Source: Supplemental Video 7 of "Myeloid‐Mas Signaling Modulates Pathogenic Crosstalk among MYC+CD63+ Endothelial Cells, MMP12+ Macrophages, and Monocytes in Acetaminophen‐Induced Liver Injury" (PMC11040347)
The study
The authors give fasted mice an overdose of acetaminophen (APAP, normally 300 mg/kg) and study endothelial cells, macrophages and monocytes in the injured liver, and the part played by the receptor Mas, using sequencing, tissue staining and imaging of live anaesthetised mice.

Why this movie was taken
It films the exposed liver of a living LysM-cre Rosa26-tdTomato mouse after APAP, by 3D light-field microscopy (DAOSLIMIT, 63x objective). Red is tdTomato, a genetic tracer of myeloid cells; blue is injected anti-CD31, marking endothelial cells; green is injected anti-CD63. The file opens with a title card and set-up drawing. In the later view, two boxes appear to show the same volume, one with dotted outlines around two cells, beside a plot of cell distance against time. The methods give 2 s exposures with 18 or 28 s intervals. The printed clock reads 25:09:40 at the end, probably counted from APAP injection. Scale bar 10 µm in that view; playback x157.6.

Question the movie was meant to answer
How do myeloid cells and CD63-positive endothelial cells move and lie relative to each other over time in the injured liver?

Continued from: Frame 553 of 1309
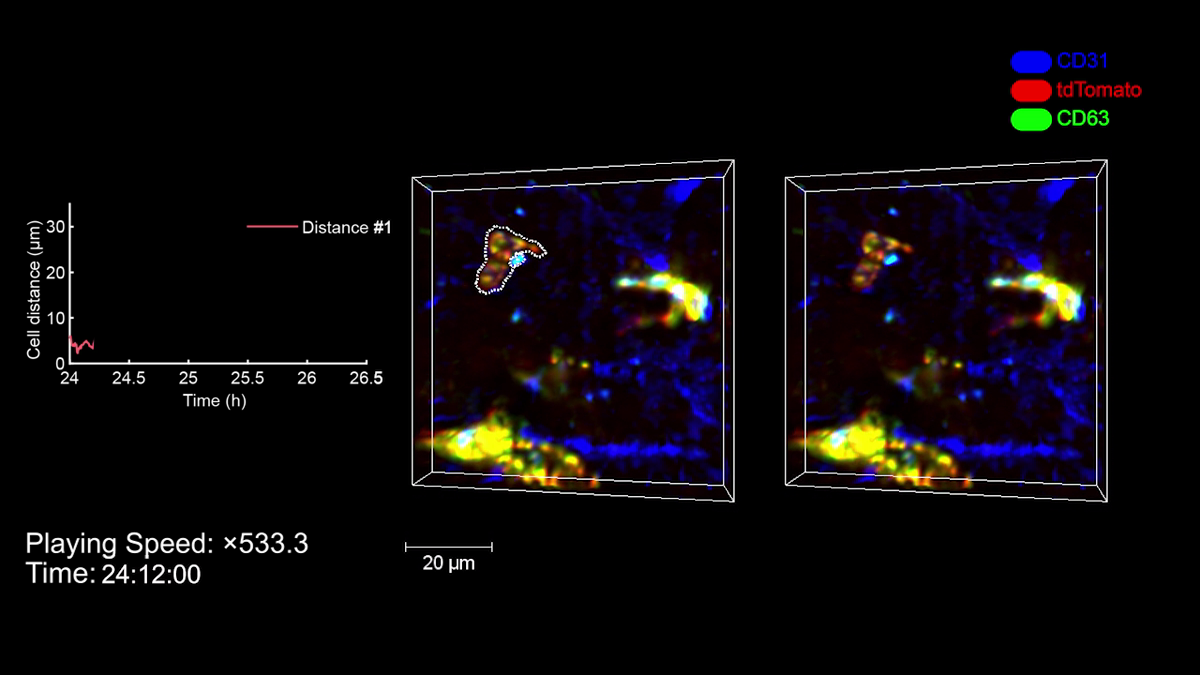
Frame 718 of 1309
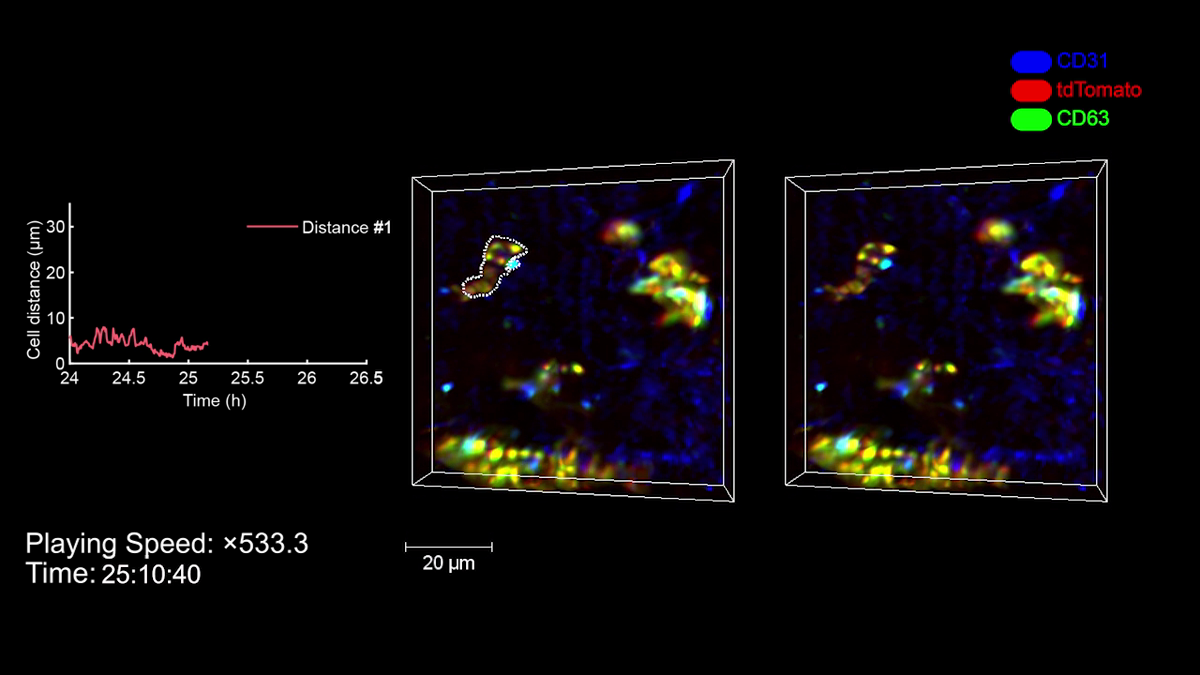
The compact myeloid cell remains with its CD63/CD31-positive partner for a further 59 minutes, repeatedly reshaping around it rather than crawling away. The cell draws up as an oval on one side by 24:21, extends an arm past the partner from 24:31, spreads to both sides by 25:01, then trails a thin tail by 25:10. Pair #1's distance rises to about 8 µm, falls to about 2 µm near 24:50 and recovers without steady separation. These swings probably follow the cell's moving mass, so they need not mean detachment. Actin-driven protrusion around an adhesive site fits, though contact remains unproven.

Other myeloid cells arrive: one reaches the far corner by 24:51, and by 25:01 myeloid signal abuts the branched cell, with a rounded cell beside it at 25:10. Recruitment is likely. The branched cell's CD63/CD31 tip loses distinctness, through retraction, overlap or depth change. The long myeloid cluster flattens and spreads along its vessel, while the CD31 line there becomes less continuous, probably partly covered rather than lost.

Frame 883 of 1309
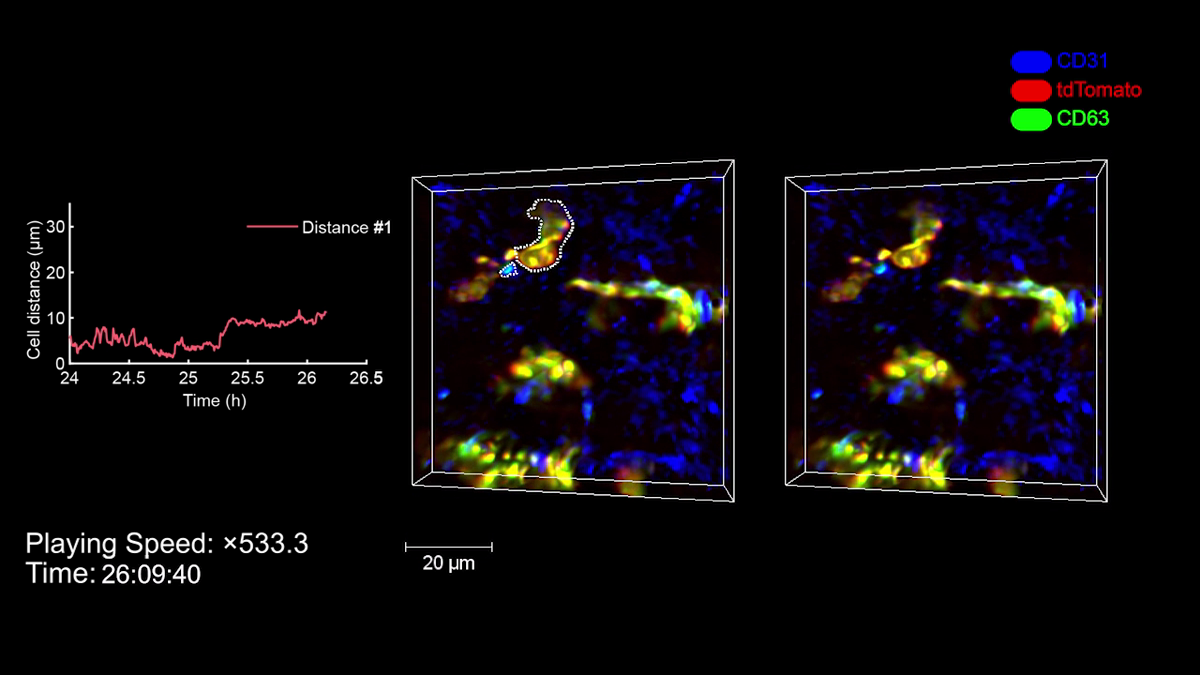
The compact myeloid cell moves its mass across to the far side of its CD63/CD31-positive partner, which barely moves. Its pale, mottled lobe empties from 25:11 while the opposite lobe fills, and by 25:18 almost all of the cell lies beyond the partner. Pair #1's distance rises from about 4 to 10 µm by 25:22, then holds near 9. A polarised cell pulling itself through a narrow tether would fit. Two overlapping cells, one fading as the other brightens, could look similar.

A bright neighbour closes in only as the shift ends, lies within a few micrometres from about 25:19 to 25:23 and then withdraws, so it probably did not push the cell across.

A rounded cell appears on the vacated side by 25:48 and stretches onto the same partner by about 25:52. The compact cell's tether then retracts, leaving a gap of about 2 µm until its edge returns near 25:59 and meets the newcomer. This suggests a shared, possibly adhesive or chemoattractant site.

Elsewhere, an elongated myeloid cell slides in from 25:16, joins the faint central structure by 25:23 and rounds into a bright body that stays. The branched cell extends an arm of roughly 25 µm by 25:44 and keeps it, as a spreading macrophage might, while other tdTomato cells come and go nearby.

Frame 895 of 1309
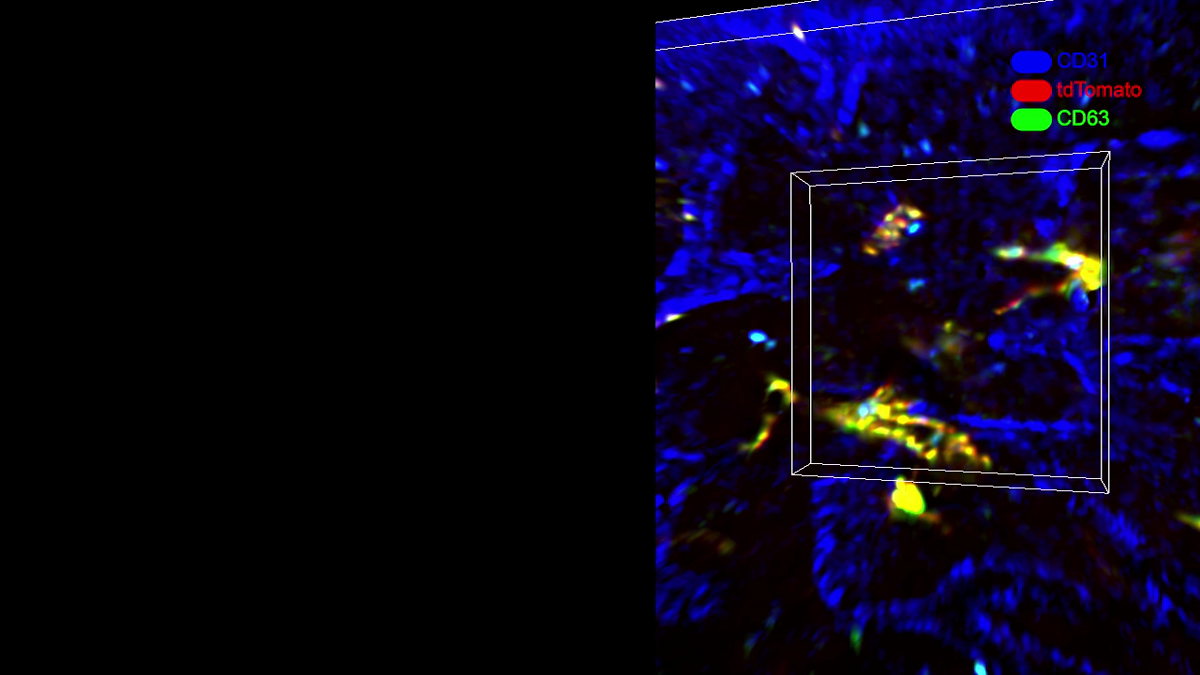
The compact myeloid cell keeps its bright end beside the CD63/CD31-positive partner as pair #1 levels off near 11 µm. The edges stay close together, so the distance reflects where the cell's mass lies and not a release. By 26:13, that end is rounder and the far lobe dimmer, with a narrow waist between them; the cell may be drawing its mass in, or the outline may hold two overlapping cells. The neighbour on the partner's other side brightens and extends around it toward the compact cell, strengthening the case for a shared myeloid docking site. Another myeloid cell enters the far corner by 26:10:40 and is gone by 26:11:40, more like brief passage than retention.

The closing clockless view probably resets to the start, so its sparser cells are not emigration.

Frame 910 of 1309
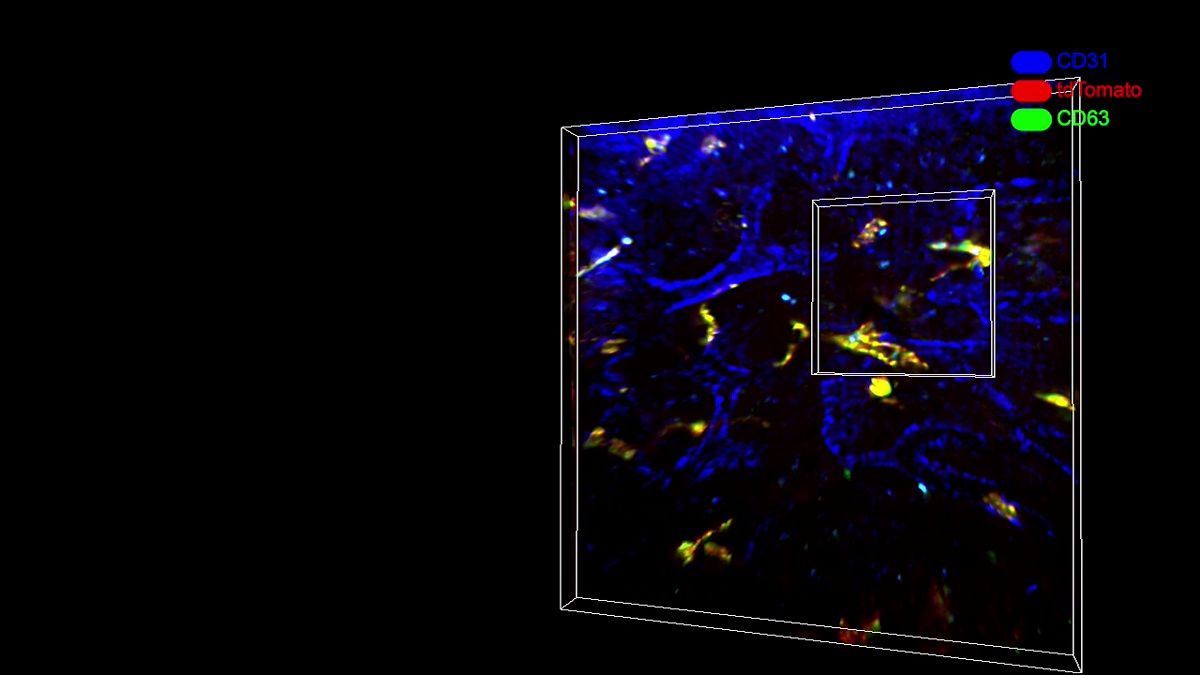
The injured liver did not visibly change. Myeloid cells, CD63/CD31 spots and vessels keep their shapes and spacing while the view pulls back. With no running clock, this stillness gives no measure of adhesion. The compact cell is again an oblique oval with its partner at one side, and the branched cell has both arms, which supports my reading that this is the starting state.

Set in the wider tissue, the pair #1 site is one of several. CD63/CD31 spots also lie apart from bright tdTomato, including a strong one just outside the subvolume, below the vessel fork. If these are endothelial patches, CD63 alone probably does not hold a myeloid cell at every site; local chemokines or other adhesion molecules may also be needed. Some could instead be platelets or labelled fragments. The large forked vessel holds few bright myeloid cells here, while elongated CD63-rich cells are spaced through the surrounding tissue, as resident Kupffer cells would be, though tdTomato cannot confirm that identity.

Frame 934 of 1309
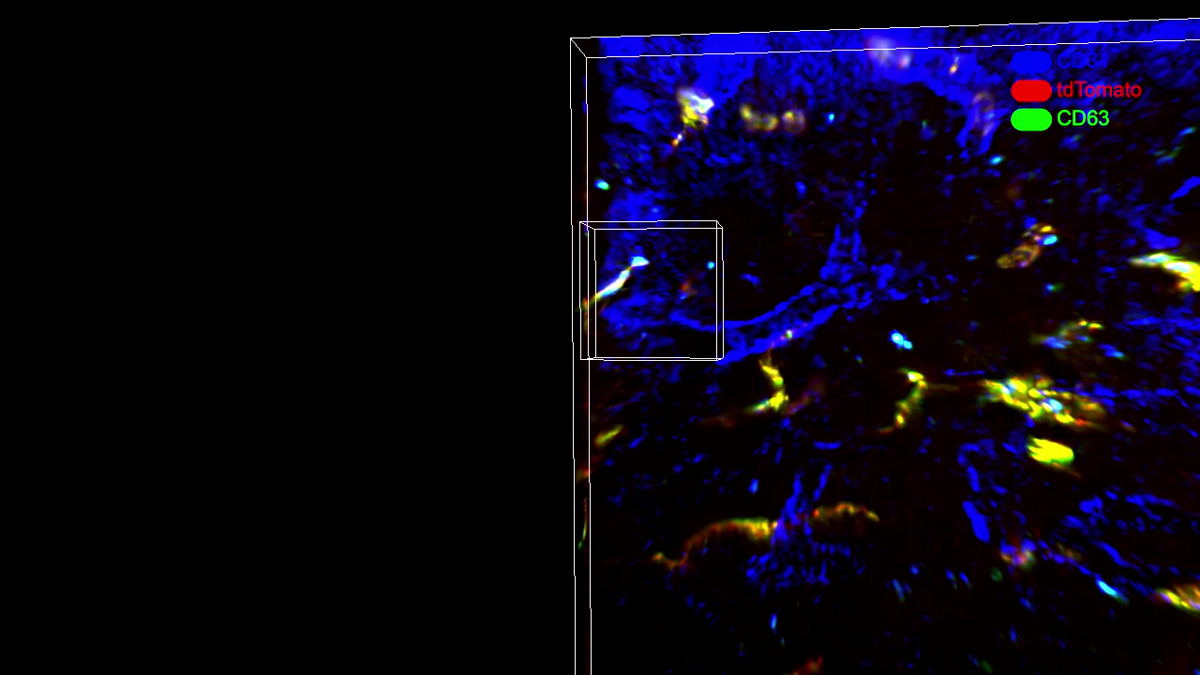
The liver is shown at a different moment from the last view. The myeloid cells change in a single step when the smaller subvolume is marked out, then hold still as the view closes in, so no speed can be read. The new arrangement matches the wide run at about 24:38 to 24:40, with dim mottled cells in the upper vessels, a short lower arm on the branched cell and the compact cell leaning away from its CD63/CD31 spot. Below the fork, a tdTomato/CD63 cell that had a body and thin arms now forms a longer, arched process, as a spreading macrophage might, although a chain of cells could look the same. A ring-like, mottled myeloid cell now lies along the upper vessel, probably a recruited leukocyte.

In the smaller subvolume, a slender structure carries all three markers along its shaft and mainly CD63/CD31 at its tip. A myeloid cell lying along CD63-positive endothelium would look like this, as would a macrophage holding captured antibody. A faint tdTomato-positive body sits a short distance away, not touching in this view, near a separate CD63/CD31 spot, and may be an approaching partner.

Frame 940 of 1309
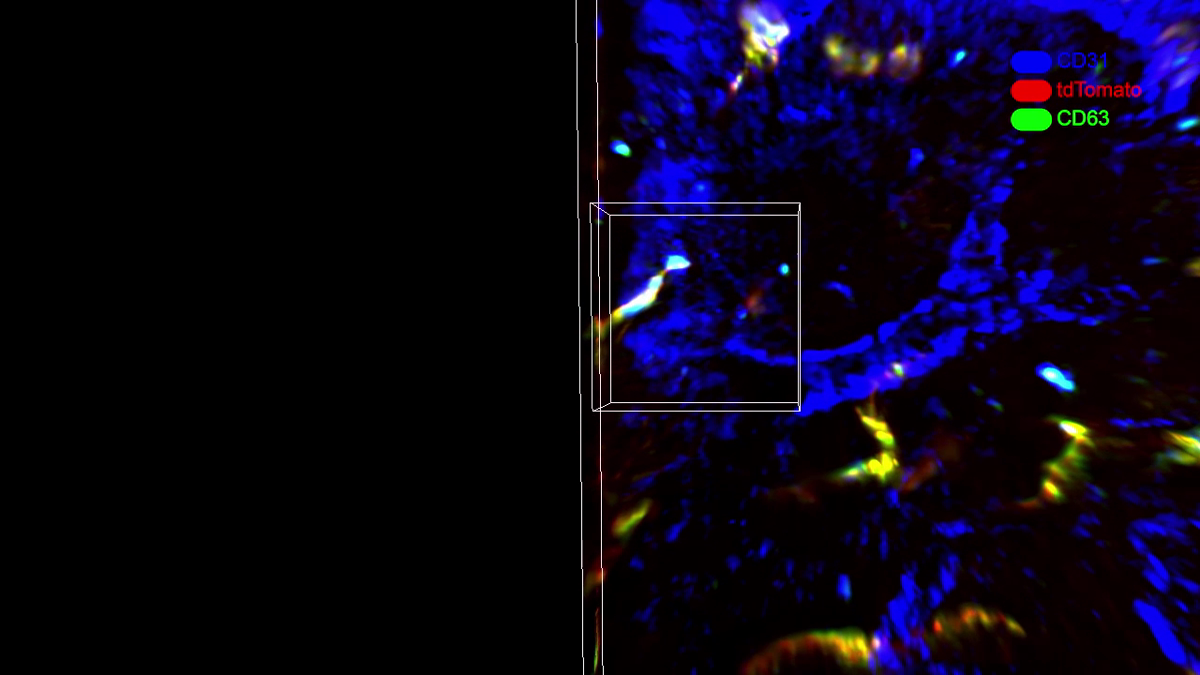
The injured liver did not visibly change: myeloid cells, CD63 spots and CD31-lined vessels keep their relative positions while the view closes in on the smaller subvolume. With no running clock, this says nothing about adhesion.

The slender structure lies within dense CD31 mesh, as expected if it follows a sinusoid wall. It grades from a CD63/CD31 tip through a triple-positive shaft to a mainly tdTomato/CD63 end at the limit of the imaged volume. A myeloid cell overlapping a strip of CD63-positive endothelium would give this gradient, but its body may lie outside the volume. The tdTomato body nearby has little CD63, as a recent recruit might, though depth could dim it.

Below the fork, an elongated myeloid cell points a thin end at the large vessel's wall, where a small spot carries CD63 and tdTomato. It may be a macrophage touching the vessel from outside. The strong CD63/CD31 spot beyond it still lacks tdTomato, so it is not a myeloid site at this moment.

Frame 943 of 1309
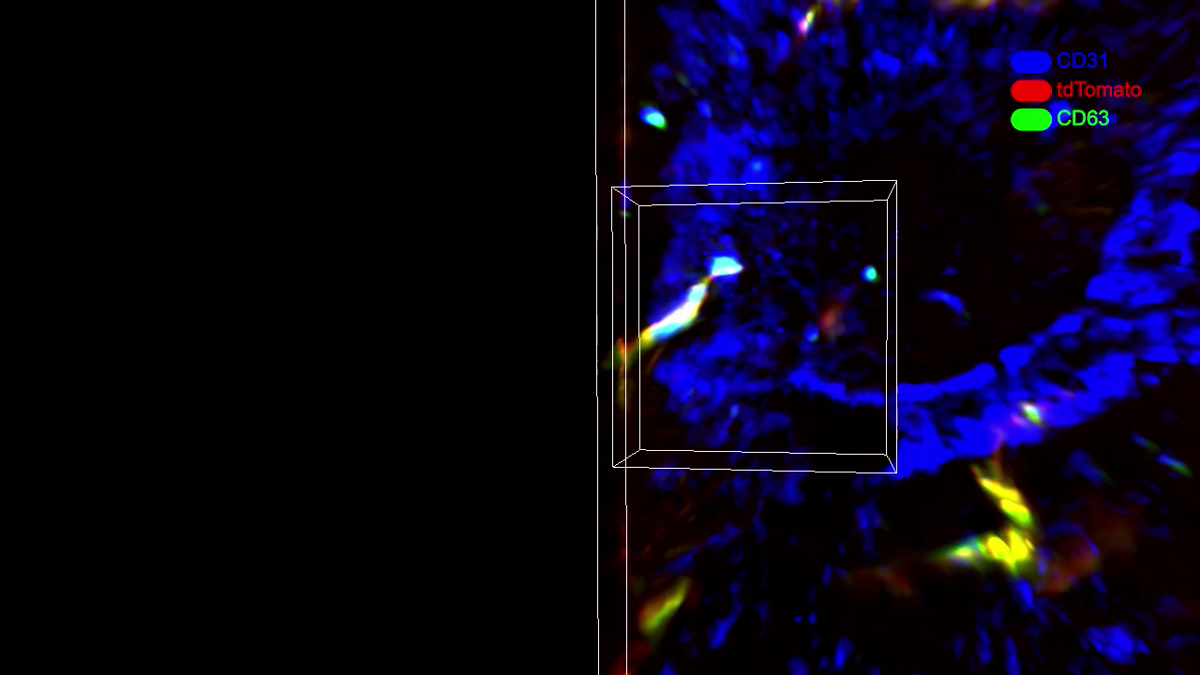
The injured liver did not visibly change: the myeloid cells, CD63/CD31 spots and vessel walls keep their arrangement as the view closes in and turns slightly. With no running clock, nothing can be said about motility or adhesion.

The closer view refines two possible contacts. The faint tdTomato body in the smaller subvolume has a tiny CD63/CD31 spot at its edge, besides the brighter one standing apart. It may therefore already touch a small endothelial patch, or carry a platelet or captured fragment, although it remains clear of the slender triple-positive structure.

Below the fork, a thin tdTomato thread runs from the elongated myeloid cell into the CD31-lined wall, where tdTomato and CD31 overlap along a short stretch up to the CD63 spot. This cell may be reaching into or along the endothelium, as perivascular macrophages can in other tissues. Equally, a second myeloid cell may lie on the wall, or the two signals may overlap only in depth.

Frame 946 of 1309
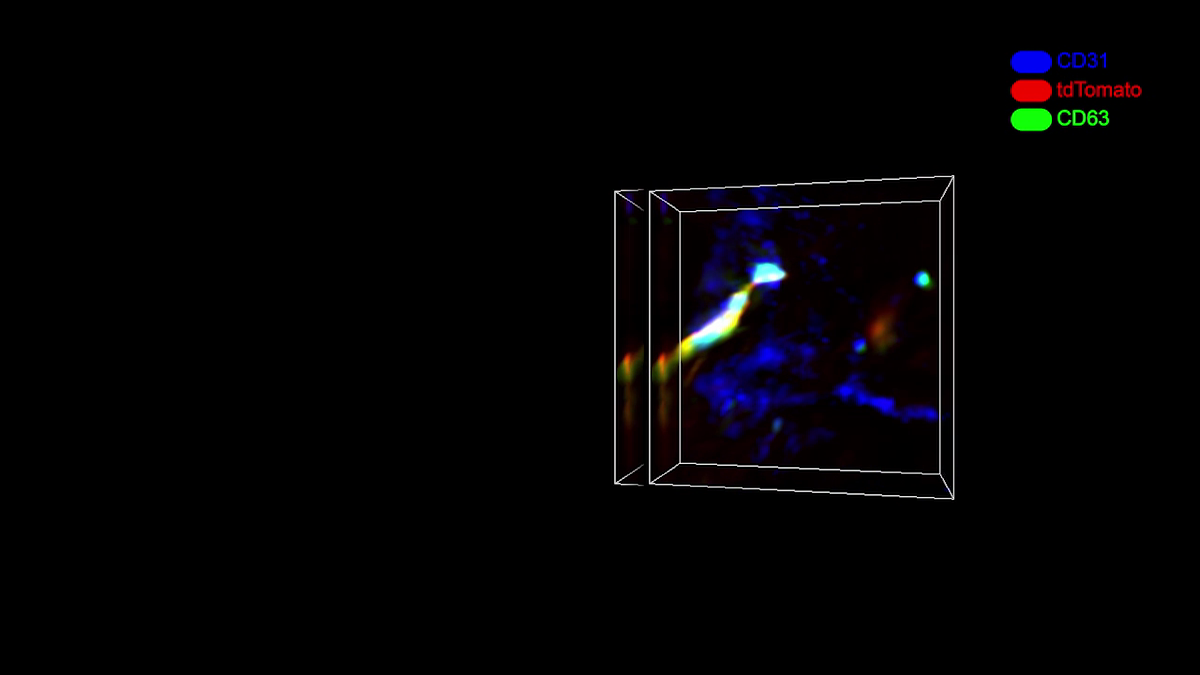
The injured liver did not visibly change. The surrounding tissue has been cut away and a second copy of the smaller subvolume begins to separate, so no cells have left or divided, and nothing can be said about adhesion.

The isolated piece sharpens two earlier readings. Much of the CD31 mesh around the slender structure is gone, so part of it probably lay at other depths, weakening my argument that the structure follows a sinusoid wall. Its shaft and tip keep their CD31, however, so that signal belongs to this tissue. A thin tdTomato/CD63 neck joins tip to shaft, as if a myeloid process reaches an endothelial patch, or holds captured label or a platelet at its end.

The faint tdTomato body carries some CD63 after all, and a narrow gap now appears between it and the small CD63/CD31 spot, making my suggested contact less certain. Its dim upper end points toward the brighter spot, but direction of travel cannot be inferred from shape alone.

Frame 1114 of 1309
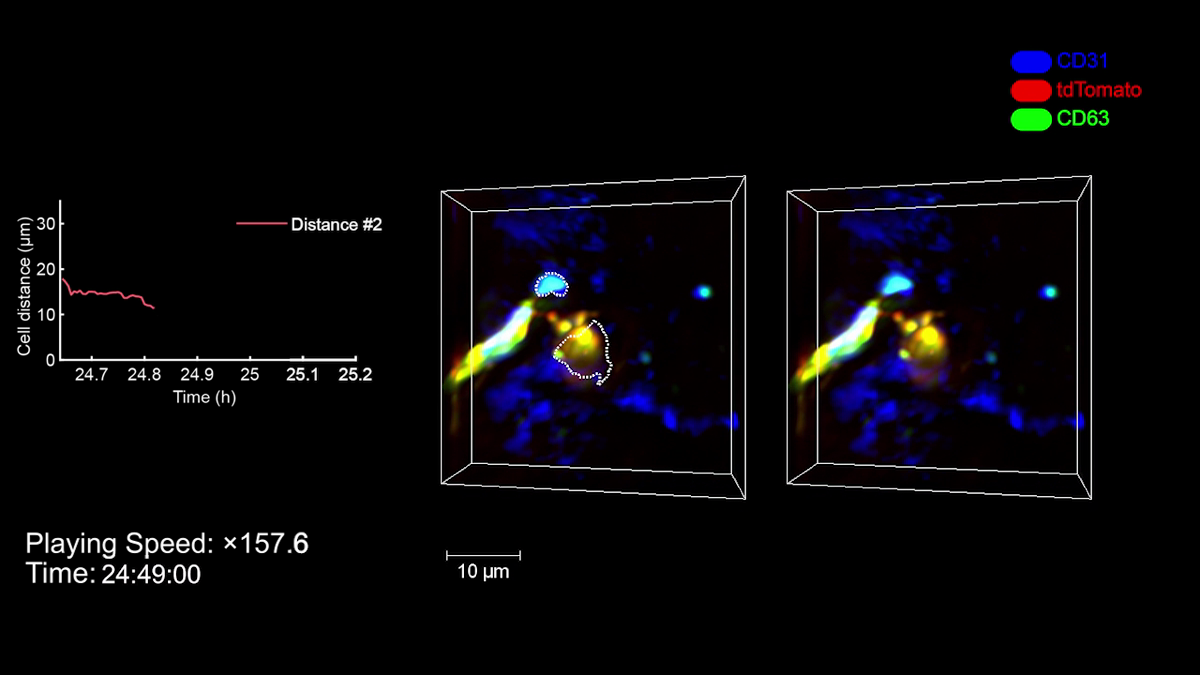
Myeloid signal closes on the CD63/CD31-positive tip as the clock runs to 24:49, but more than one body is involved. The outlined tdTomato cell starts about 18 µm away, reads 15 µm by 24:40 and stays there until about 24:45 as it dims and moves sideways. The distance then falls to about 11 µm. That would suit crawling better than free flow, although much of the outlined signal is very weak.

Brighter tdTomato bodies flash beside the CD31 strand around 24:39-24:40, 24:42:30 and 24:47, each for about a minute or two. They are probably leukocytes passing along that vessel or dipping through the imaged depth. From 24:44 a more lasting CD63/tdTomato body builds up beside the shaft outside the outline. By 24:49 it is large and mottled with knobby protrusions toward the tip-shaft junction, and the outline has begun to overlap it. The tracked cell may have joined it, or tracking may be passing to a different cell.

The tip's CD63/CD31 area shrinks by about half from 24:46 and its thin neck to the shaft becomes unclear. A nearby reference spot drifts the same way but shrinks less, so a change in depth or partial covering by the arriving body is more likely than antigen loss. Tip and shaft may be separate structures.

